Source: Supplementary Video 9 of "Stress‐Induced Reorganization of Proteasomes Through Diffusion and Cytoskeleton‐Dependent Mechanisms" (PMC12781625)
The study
The authors tag proteasome subunits with fluorescent proteins at their genomic loci in HEK293A cells and use several imaging methods, including single-particle tracking, to study where proteasomes are and how they move, at rest and under stress.

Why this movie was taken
It illustrates the raw single-particle tracking data. The text links it to a resting live cell expressing PSMD14-eGFP, a subunit of the 19S regulatory particle, imaged in TIRF mode, which lights only the part of the cell nearest the coverslip. One greyscale panel, a strongly enlarged small region: each square is one camera pixel (107 nm) and brighter means more eGFP signal, over a noisy background. Circles mark spots; the red and blue lines are overlaid tracks. The circle colours are not explained. Exposure 5 ms per frame; printed clock from 0 to 195 ms. The scale bar has no printed length; from the pixel size it is about 0.5 µm.

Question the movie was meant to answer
How do individual tagged proteasome particles move over a fraction of a second in a live cell?

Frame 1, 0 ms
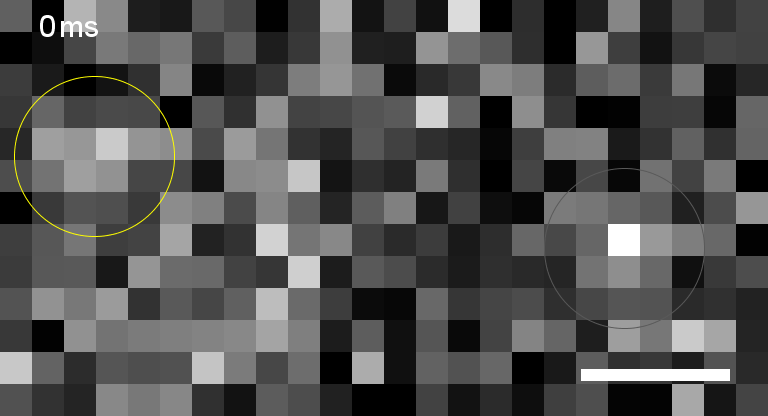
The system is the 26S proteasome, the protease that degrades ubiquitin-tagged proteins: a barrel-shaped 20S core capped at one or both ends by 19S particles. The 19S recognises the ubiquitin chain, unfolds the substrate with its ATPases and feeds it into the core, while PSMD14, the tagged subunit, cuts the chain off. A spot should therefore report 19S-containing particles, probably mostly capped proteasomes, although free 19S or lid subcomplexes would look the same. The complex is only tens of nanometres long, far smaller than its optical blur, so the movie reports position, not shape. The experiment asks whether particles diffuse freely, are slowed by crowding or binding, or are held in place.

In this resting cell, two candidate particles lie about 1.8 µm apart near the coverslip-facing surface. Their total PSMD14-eGFP signals are similar and only just above the background speckle. One looks like a single bright pixel and the other like a pale patch, but optical blur alone should spread even a motionless particle over two or three pixels, so with this few photons the difference says little about motion or depth. Single bright pixels elsewhere are as likely noise as proteasomes. No track exists yet, so mobility remains open.

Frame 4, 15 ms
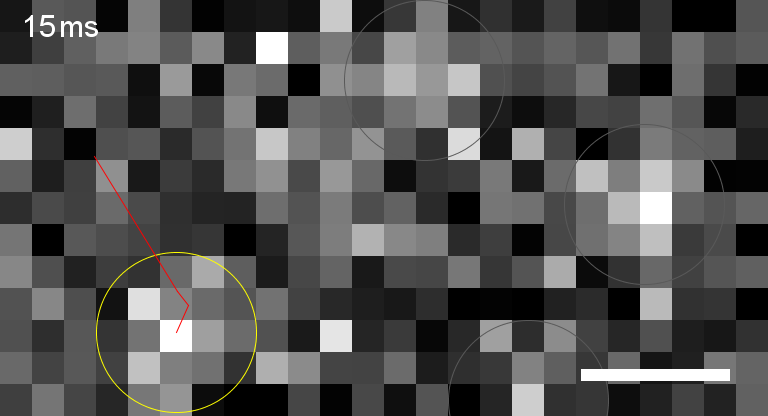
The tracked proteasome particle looks almost still from 5 to 15 ms, with steps of only about 0.06 and 0.1 µm, but the long step that precedes them is doubtful. The track starts on the fainter candidate and jumps about 0.5 µm in 5 ms. A single step that long corresponds to roughly 14 µm²/s, faster than expected for so large a complex in crowded cytosol. The PSMD14-eGFP signal at the start barely exceeds the background speckle, whereas from 5 ms it is clear, so the track probably joined a faint particle or noise to a particle first seen at 5 ms.

If the jump were real, the particle may then have been captured, perhaps by a substrate or a cell structure. The short steps are close to the likely localisation error, so it may barely be moving, but two of them do not prove arrest.

The other bright particle goes undetected at 10 ms; a spot reappears roughly 0.1 µm away at 15 ms. Blinking, a brief excursion in depth or replacement could explain this. Fainter new candidates remain unlinked.

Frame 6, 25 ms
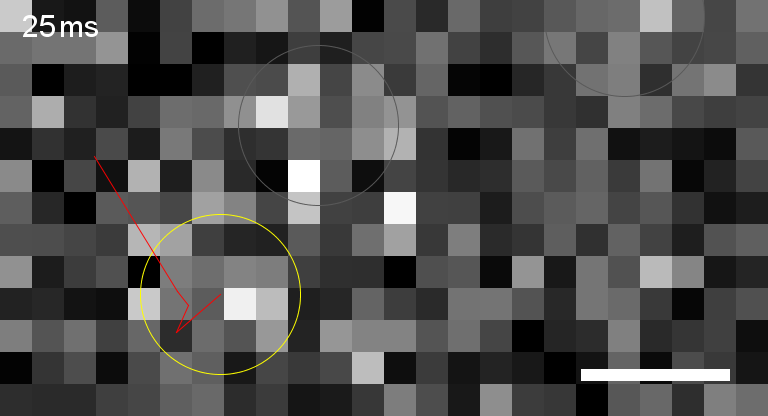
The tracked proteasome particle probably keeps wandering locally instead of staying arrested. Its new position lies about 0.2 µm from the 15 ms one, so firm capture, suggested earlier, now looks less likely. The particle was not detected at 20 ms and the track bridges that gap, so this is a net displacement over 10 ms, not one step. The turn reverses its heading, and it stays within about 0.2 µm of every position since 5 ms. That fits slowed or loosely confined diffusion, but so few noisy points cannot exclude free diffusion or a false link.

The other bright particle brightens at 20 ms while shifting only about 0.06 µm, then vanishes by 25 ms. It may first have come nearer the coverslip, or overlapped a second particle, then left the thin TIRF layer; a freely diffusing proteasome could do so within 5 ms. Blinking or bleaching is also possible. Fainter candidates remain unlinked.

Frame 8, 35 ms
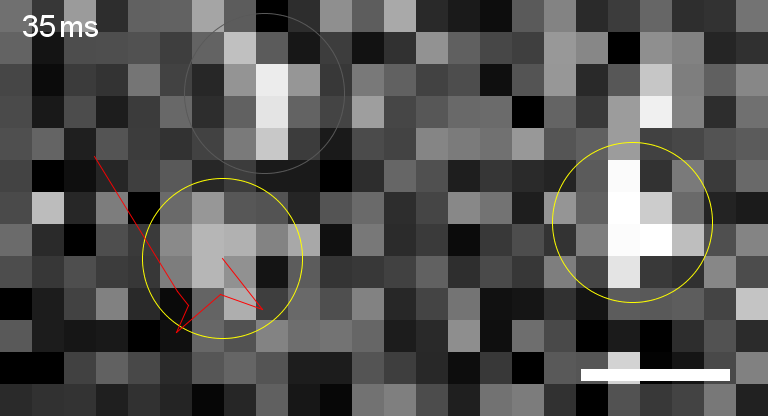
The tracked proteasome particle still looks mobile, not held in place. It moves about 0.15 µm by 30 ms, then about 0.2 µm in a sharply different direction by 35 ms, a net shift of only about 0.1 µm since 25 ms. Its positions since 5 ms now span about 0.3 µm, widening the 0.2 µm range noted earlier. Steps this size suggest diffusion of very roughly 1-2 µm²/s, though localisation error inflates that. Its PSMD14-eGFP signal is compact at 30 ms, then dim and spread at 35 ms, as if it swept more area or moved deeper. Loose confinement and ordinary diffusion both remain possible.

The other bright particle is back at 35 ms after two dark frames, within about 0.03 µm of where it was at 20 ms. All its detections so far lie within about 0.16 µm. Return to so nearly the same place is best explained by one slowly moving or held particle that blinked, or briefly shifted in depth; a newcomer would have to land there by chance. Its elongated signal could reflect noise, motion during exposure or two overlapping particles. A fainter unlinked candidate, detected throughout, brightens too, making a real particle more likely.

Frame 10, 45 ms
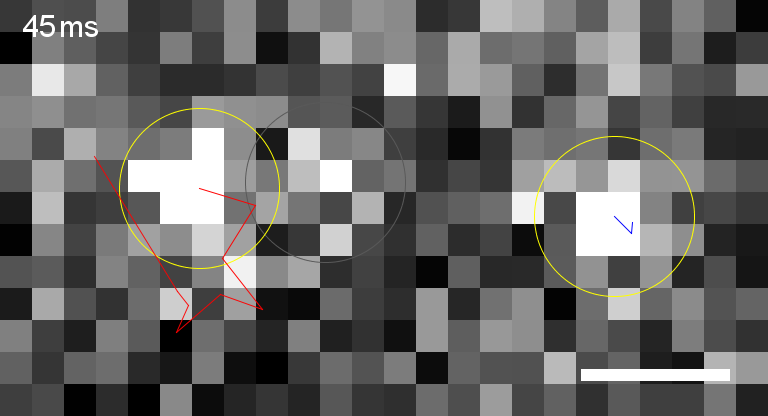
Two proteasome particles now appear to differ in mobility. The first keeps wandering, with two steps of about 0.2 µm in different directions, and its range since 5 ms grows to about 0.5 µm. That weakens tight confinement and favours diffusion through the cytosol near the coverslip-facing surface.

The second particle, which returned at 35 ms and is now tracked, moves only about 0.04 and then 0.08 µm, near the likely localisation error. Its PSMD14-eGFP signal ends in a compact block, as expected from little movement during exposure. It may be engaged with a bulky substrate or held by a cell structure, but two short steps could still be chance.

The first particle brightens at 40 ms and more at 45 ms, perhaps by approaching the coverslip or overlapping another particle. Both links are open to doubt. At 40 ms the faint candidate nearby vanishes just as the tracked spot brightens, while a weak patch remains about 0.3 µm away, near the 35 ms position. At 45 ms a faint unlinked candidate lies about 0.25 µm from the 40 ms position, nearly as close as the chosen spot.

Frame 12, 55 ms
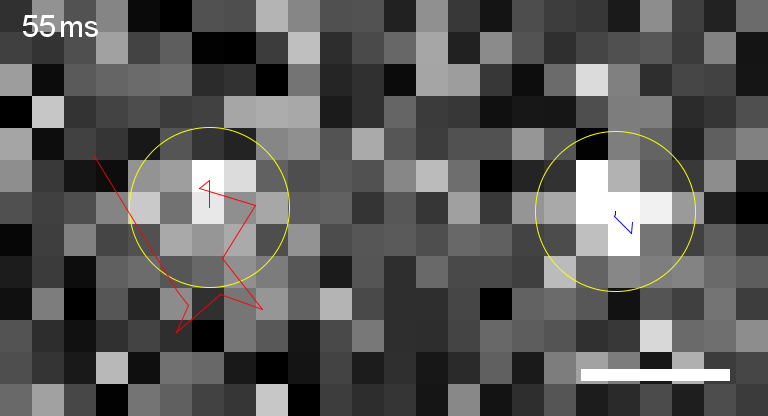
The second proteasome particle now looks genuinely held in place, or at least strongly slowed. Its last two steps are only about 0.01 µm each, and all its positions over 20 ms lie within about 0.1 µm, whereas a particle diffusing at the 1-2 µm²/s estimated for the first would typically move about 0.3-0.4 µm. That makes chance less likely and supports binding, perhaps to a large substrate or a cell structure, though the movie cannot show to what.

The first particle also slows, with steps of about 0.04 and 0.09 µm that bring it back on itself. This could be a brief binding event, but two short steps also occur in ordinary diffusion. Its PSMD14-eGFP signal falls sharply and spreads at 50 ms, then partly recovers, so its position there is poorly defined. A move deeper, blinking or loss of an overlapping particle could explain this. The fainter neighbour has disappeared, so the doubtful link at 45 ms remains unresolved.

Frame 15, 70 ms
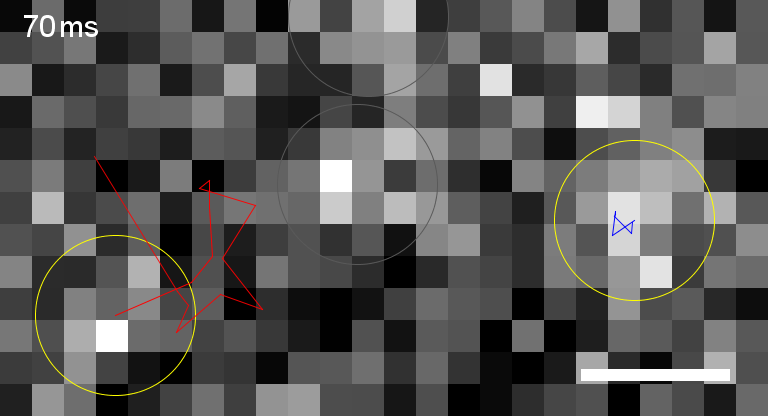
The first proteasome particle is moving again, so any pause at 50-55 ms was brief or just a run of short diffusive steps. It takes steps of about 0.17 and 0.11 µm, passing back through the area it explored at 5-15 ms, and its PSMD14-eGFP signal stays clear at 60 and 65 ms. The next step, about 0.28 µm to 70 ms, is much less certain: that position rests on one bright pixel with a total signal no higher than background speckle, so the particle may really have gone dark or moved deeper. If the link is right, its range since 5 ms widens to about 0.6 µm. Revisiting old ground without settling suits a random search for substrates better than transport or tight confinement.

The second particle still stays within about 0.1 µm after 35 ms, where free diffusion would typically carry it 0.4-0.5 µm, which strengthens the case for binding. Its signal breaks up at 65 ms and loses its brightest pixels by 70 ms, but its total falls only modestly and remains well above background, so ordinary photon noise could explain this.

New candidates near the first particle remain unlinked.

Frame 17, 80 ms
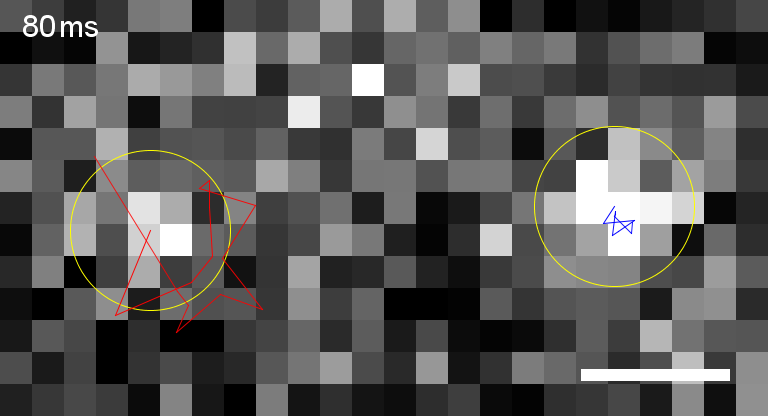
The second proteasome particle still behaves as bound or strongly slowed. Its new steps are about 0.1 and 0.07 µm, and its positions over 45 ms stay within roughly 0.1 µm, where free diffusion would typically carry it 0.4-0.6 µm. Its PSMD14-eGFP signal changes little at 75 ms, then becomes bright and broad at 80 ms. Blinking of one of two eGFPs on a double-capped proteasome, a small shift toward the coverslip, or another particle passing through could explain the rise.

The first particle is found clearly again at 80 ms, only about 0.2 µm from its 65 ms position. The track reaches it by a sharp turn back of about 0.3 µm from the doubtful 70 ms position, so that excursion may never have happened. Either path is compatible with the earlier 1-2 µm²/s. It is undetected at 75 ms, and a faint, spread signal between its 65 and 80 ms positions could be the same particle, dim or smeared, or noise. Its explored range does not widen, and loose confinement remains unproven. The unlinked candidates of 70 ms disappear within 5 ms, so they were brief visitors or noise.

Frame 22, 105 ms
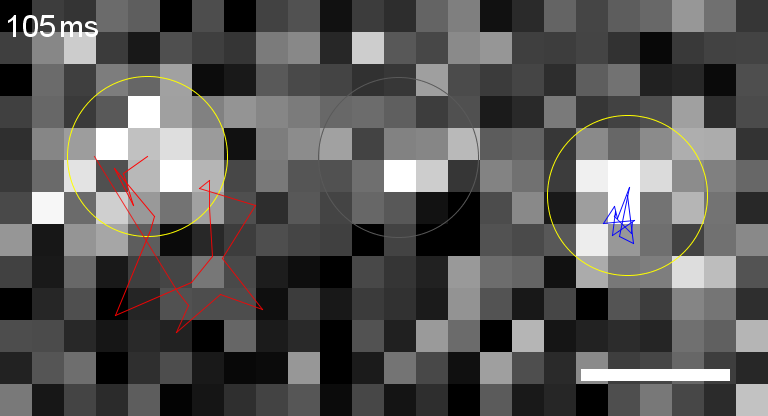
The second proteasome particle still looks tethered. Its longer steps, about 0.11, 0.17 and 0.16 µm, alternate with ones of about 0.04-0.05 µm and mostly swing back and forth along one line, widening its range to almost 0.2 µm. Its positions are no further apart after 50 ms than after 10 ms, which is how measurement error around a fixed point behaves, so the wider swings are probably position error rather than a loosening tether. Free diffusion over 70 ms would typically carry it 0.5-0.7 µm. Its PSMD14-eGFP signal is dim at 100 ms, making that position least certain.

The first particle drifts back near its starting area, with a step of about 0.2 µm at 90 ms, then stays within roughly 0.17 µm for 15 ms. That may be a brief slowing, but free diffusion often gives such a run, and its range since 5 ms reaches about 0.7 µm. The particles' individual steps now overlap in size, so the contrast rests on how far each explores.

A faint candidate between them is detected at 100 and 105 ms, about 0.12 µm apart, perhaps one particle but unlinked.

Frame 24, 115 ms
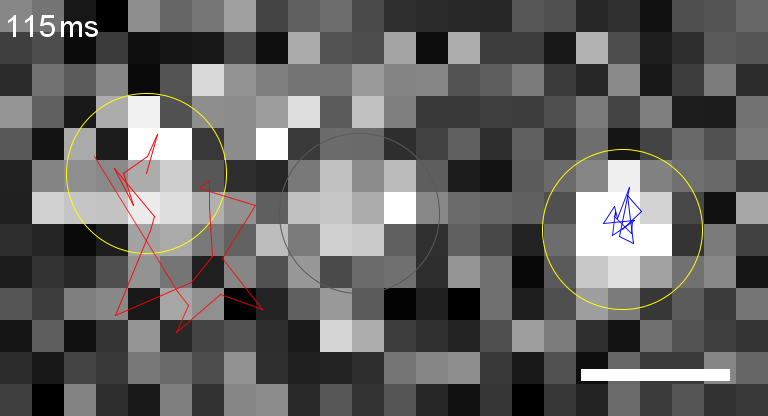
The second proteasome particle still behaves as tethered. Its steps are about 0.07 and 0.09 µm and stay inside the 0.2 µm area already covered, although free diffusion over 80 ms would typically carry it 0.6-0.8 µm. The return to short steps fits the view that the swings of 90-105 ms were mostly position error.

The first particle lingers too, with steps of about 0.08 and 0.14 µm. Its positions since 90 ms span about 0.25 µm, somewhat compact for its earlier mobility, so a transient interaction or crowded pocket is possible, but 25 ms is too short to exclude chance. Its PSMD14-eGFP signal surges at 110 ms, then splits into two patches, so that last position may average motion or two particles.

The second particle dims as the first surges, then brightens strongly, so a general lamp flicker cannot explain both. Changes in depth, blinking or overlap could. The faint candidate between them, missed at 110 ms, reappears about 0.23 µm away, compatible with diffusion but unlinked.

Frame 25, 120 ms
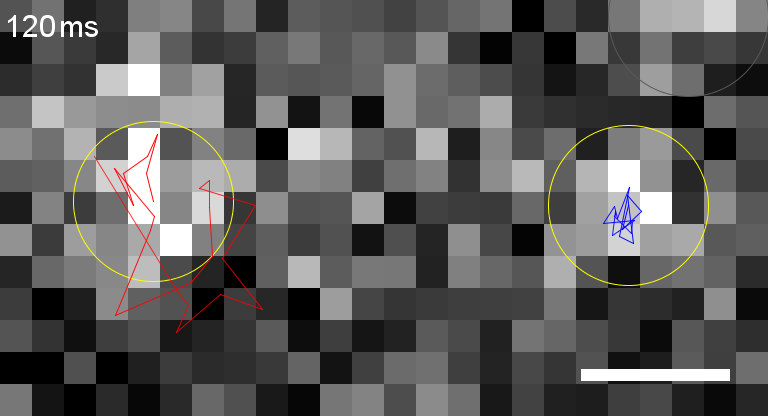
The first proteasome particle is still lingering, which slightly strengthens the case for a temporary slowdown. Its step of about 0.1 µm stays inside the 0.25 µm area used since 90 ms, and its net shift over those 30 ms is only about 0.17 µm, where its earlier 1-2 µm²/s would typically give 0.35-0.5 µm. A weak interaction or crowded pocket could do this, but a chance run remains possible. Its PSMD14-eGFP signal stretches roughly along the direction of this step, as expected from motion during exposure, although a second particle could also elongate it.

The second particle still behaves as tethered: it shifts about 0.08 µm within its 0.2 µm area after 85 ms. Its signal shrinks sharply to two bright pixels, so the brightening at 115 ms was transient, fitting blinking, a change in depth or a passing particle.

The faint candidate between them is gone, and a new one appears about 1.3 µm away, too far for plausible diffusion in 5 ms, so it is probably another particle or noise.

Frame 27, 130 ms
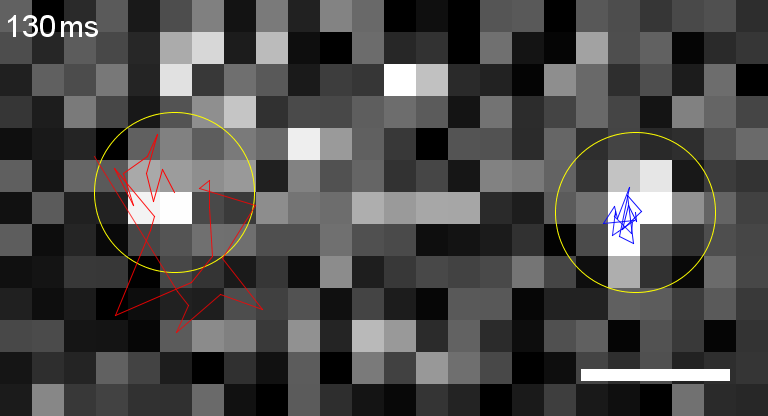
The first proteasome particle is still lingering, so the case for a temporary slowdown grows a little. Its steps of about 0.11 and 0.09 µm nearly cancel, and it has stayed within about 0.25 µm for 40 ms, where its earlier 1-2 µm²/s would typically carry it 0.4-0.6 µm. A weak, reversible interaction or a crowded pocket could do this, though chance is not excluded. Its PSMD14-eGFP signal is bright and broad at 125 ms, then falls to two bright pixels lying about 0.07 µm from the fitted position, so the last step is little larger than its uncertainty.

The second particle remains tethered, with steps of only about 0.06 and 0.03 µm. It keeps to its 0.2 µm area after 95 ms, long enough for free diffusion to carry it 0.6-0.9 µm.

A faint candidate reappears between them at 125 ms and goes undetected at 130 ms, leaving a dim streak nearby that could be a fast particle smeared by motion, or noise.

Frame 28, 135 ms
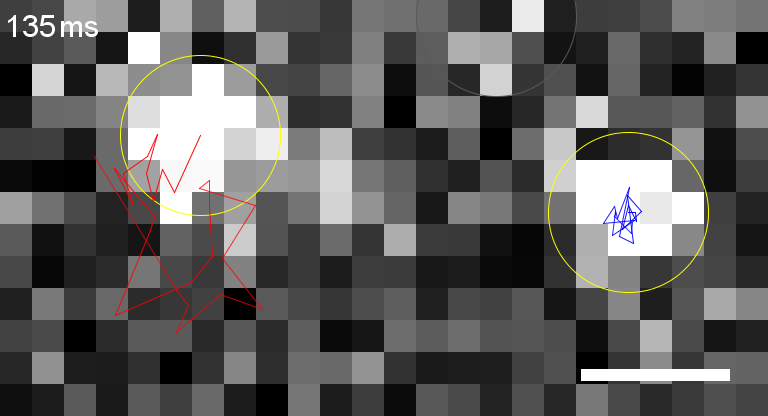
The first proteasome particle appears to leave the area where it was lingering, so the case for a temporary slowdown weakens. It takes a step of about 0.2 µm, its longest since 90 ms, and its range since then grows to about 0.33 µm. Its net shift of about 0.3 µm over 45 ms is now only modestly below the 0.4-0.6 µm expected at 1-2 µm²/s. A weak interaction may have ended, or there was none.

Its PSMD14-eGFP signal becomes far brighter and extends back toward its 130 ms position. Motion during exposure could stretch the signal but not supply extra light, so the particle probably also moved closer to the coverslip, recovered a blinking eGFP, or was joined by a second particle. In that last case the step would be partly false.

The second particle stays tethered, shifting only about 0.02 µm while brightening strongly. Both brighten together without a matching rise in background, so coincidence is likely, though stronger illumination could contribute.

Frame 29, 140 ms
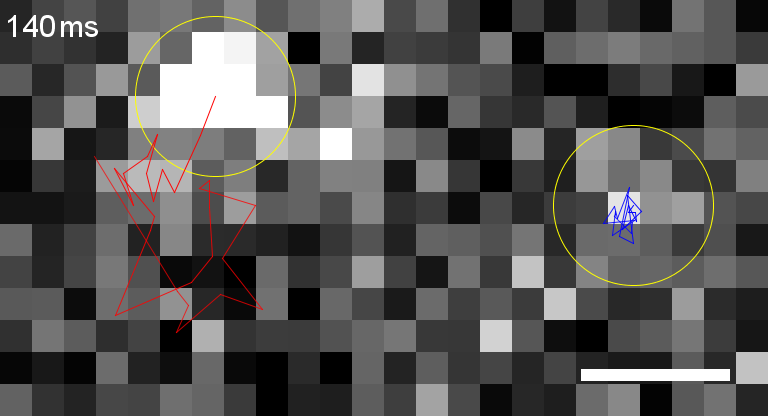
The first proteasome particle has now left the area where it lingered. It steps about 0.14 µm in nearly the same direction as before, a net shift of about 0.35 µm in 10 ms, and its overall range reaches about 0.8 µm. Two aligned steps are common in diffusion, so they do not show directed transport. Its PSMD14-eGFP signal stays very bright and shifts as a whole, so the motion at 135 ms was probably real. However, a faint patch remains near the 130 ms position, so the track may have switched to a brighter newcomer, leaving the original behind.

The second particle apparently remains tethered, shifting about 0.03 µm, but its signal collapses to one modest pixel over a faint haze, making this position uncertain. Because the first stays bright, a general drop in illumination is unlikely, as is the stronger lamp considered at 135 ms. Blinking, bleaching, a move deeper or departure of an overlapping particle could explain the loss. It is the deepest dimming since this track began; the site also went dark at 25-30 ms before a spot returned.

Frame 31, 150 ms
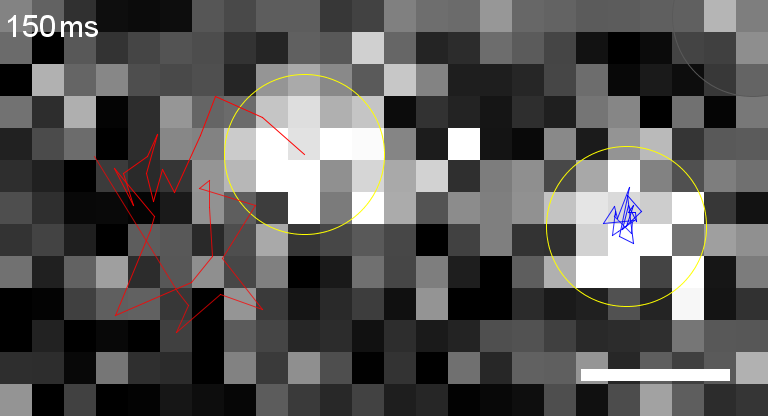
The first proteasome particle is ranging freely, so any slowdown at 90-130 ms has ended. It takes steps of about 0.17 and 0.19 µm along a curving path, a net shift of about 0.45 µm since 130 ms, close to the 0.3-0.4 µm typical of its earlier 1-2 µm²/s. Its bright PSMD14-eGFP signal spreads and becomes patchy by 150 ms, to about 1.5 times the width of the held particle's average spot. Motion during a 5 ms exposure at that diffusion rate should widen a spot far less, so an overlapping second particle is likely, and it would also help explain the extra brightness. The faint patch at the former position has faded, but this does not settle whether the track switched to a newcomer.

The second particle goes undetected at 145 ms, its signal down to background, then a bright spot reappears about 0.07 µm from its 140 ms position, inside its 0.2 µm area. Blinking of a tethered particle explains this best. Permanent bleaching is ruled out unless another particle replaced it. The new signal is unusually broad and irregular, so a passing particle may contribute and the position is uncertain. Free diffusion over 115 ms would typically carry it 0.7-1.0 µm, so tethering still holds if it is the same particle.

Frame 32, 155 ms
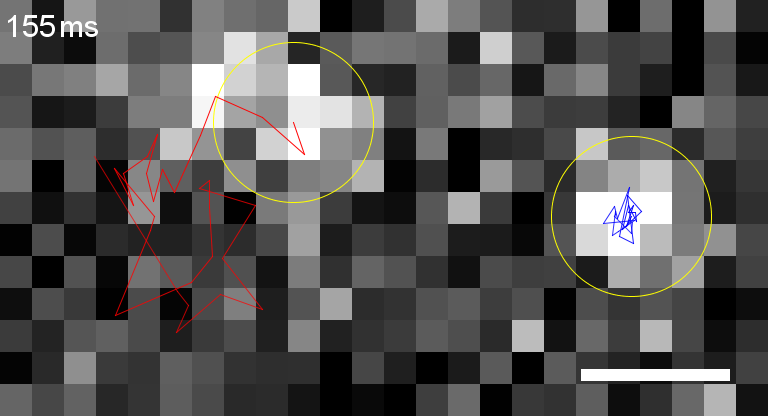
The first proteasome particle probably keeps diffusing, but its identity is less certain. It turns sharply back with a step of about 0.11 µm, which ends the curving run since 135 ms and fits a random search better than directed transport. Its PSMD14-eGFP signal dims and separates into two patches about 0.3 µm apart, one near the fitted position and the other close to where the track was at 140 ms. The simplest reading is two particles that had overlapped, which would also help explain the strong brightening from 135 ms. One particle smeared by fast motion, or noise within a broad spot, could look similar, and the track could be following either particle.

The second particle still behaves as tethered, shifting only about 0.04 µm within its 0.2 µm area. Its signal stays bright but becomes compact, so the irregular spread at 150 ms was transient, perhaps a passing particle. The return of a well-defined spot at the same site strengthens the case for blinking at 145 ms.

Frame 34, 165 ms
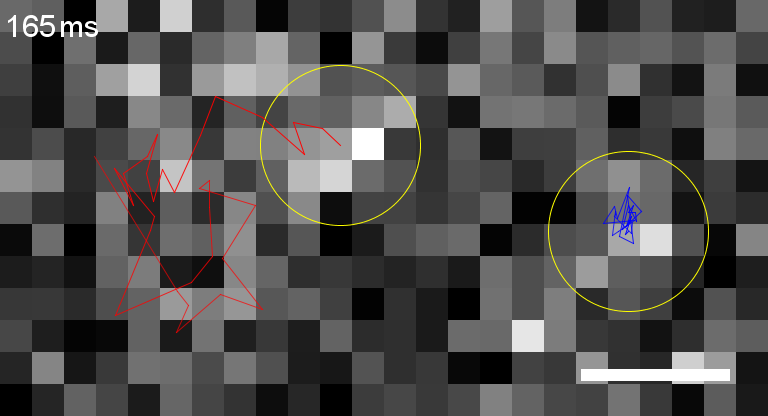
The first proteasome particle probably keeps diffusing, stepping about 0.1 and 0.08 µm toward the second particle. The net shift of about 0.17 µm in 10 ms fits 1-2 µm²/s and takes its overall range, leaving out the doubtful 70 ms position, to just over 0.8 µm. Its PSMD14-eGFP signal falls sharply at 160 ms, and the second patch seen at 155 ms fades too. If that patch was another particle, it probably left the TIRF layer or went dark. The fitted positions now rest on a few scattered pixels, so these short steps are uncertain.

The second particle still behaves as tethered, shifting about 0.06 and then 0.02 µm within its 0.2 µm area, where 130 ms of free diffusion would typically carry it 0.7-1.0 µm. It stays bright at 160 ms, then collapses to one modest pixel at 165 ms. A similar loss at 140-145 ms was reversible, so blinking or small depth changes remain likelier than bleaching, which is not excluded this time. The two particles dim 5 ms apart, which argues against a shared drop in illumination.

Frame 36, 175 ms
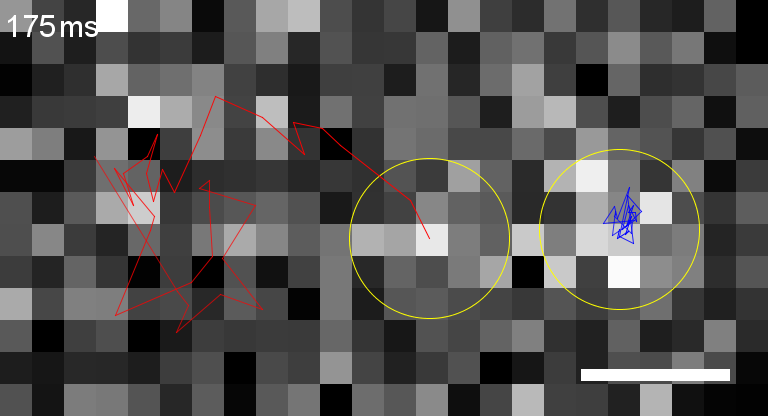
The first proteasome particle may have travelled on, or may simply have been lost. The track adds steps of about 0.3 and 0.14 µm, a net 0.43 µm in 10 ms, above the 0.2-0.3 µm typical of 1-2 µm²/s. Its 165 ms site goes completely dark, but the new PSMD14-eGFP signals are weak, one bright pixel with faint neighbours each time, and spots this strong are common in the background within that distance. A jump onto noise or a faint second particle is therefore as likely as a long diffusive step. If the links are right, the overall range grows to about 1.1 µm and ends about 0.65 µm from the second particle. The implied 40 µm/s is far beyond known motor speeds of a few µm/s, so transport is the least likely reading.

The second particle remains tethered, with steps of about 0.04 and 0.03 µm inside its 0.2 µm area after 140 ms. Its signal recovers partly at 170 ms and further by 175 ms, so the dimming at 165 ms was not permanent bleaching unless another particle replaced it. By 175 ms the signal is broad and patchy, perhaps including a passing particle.

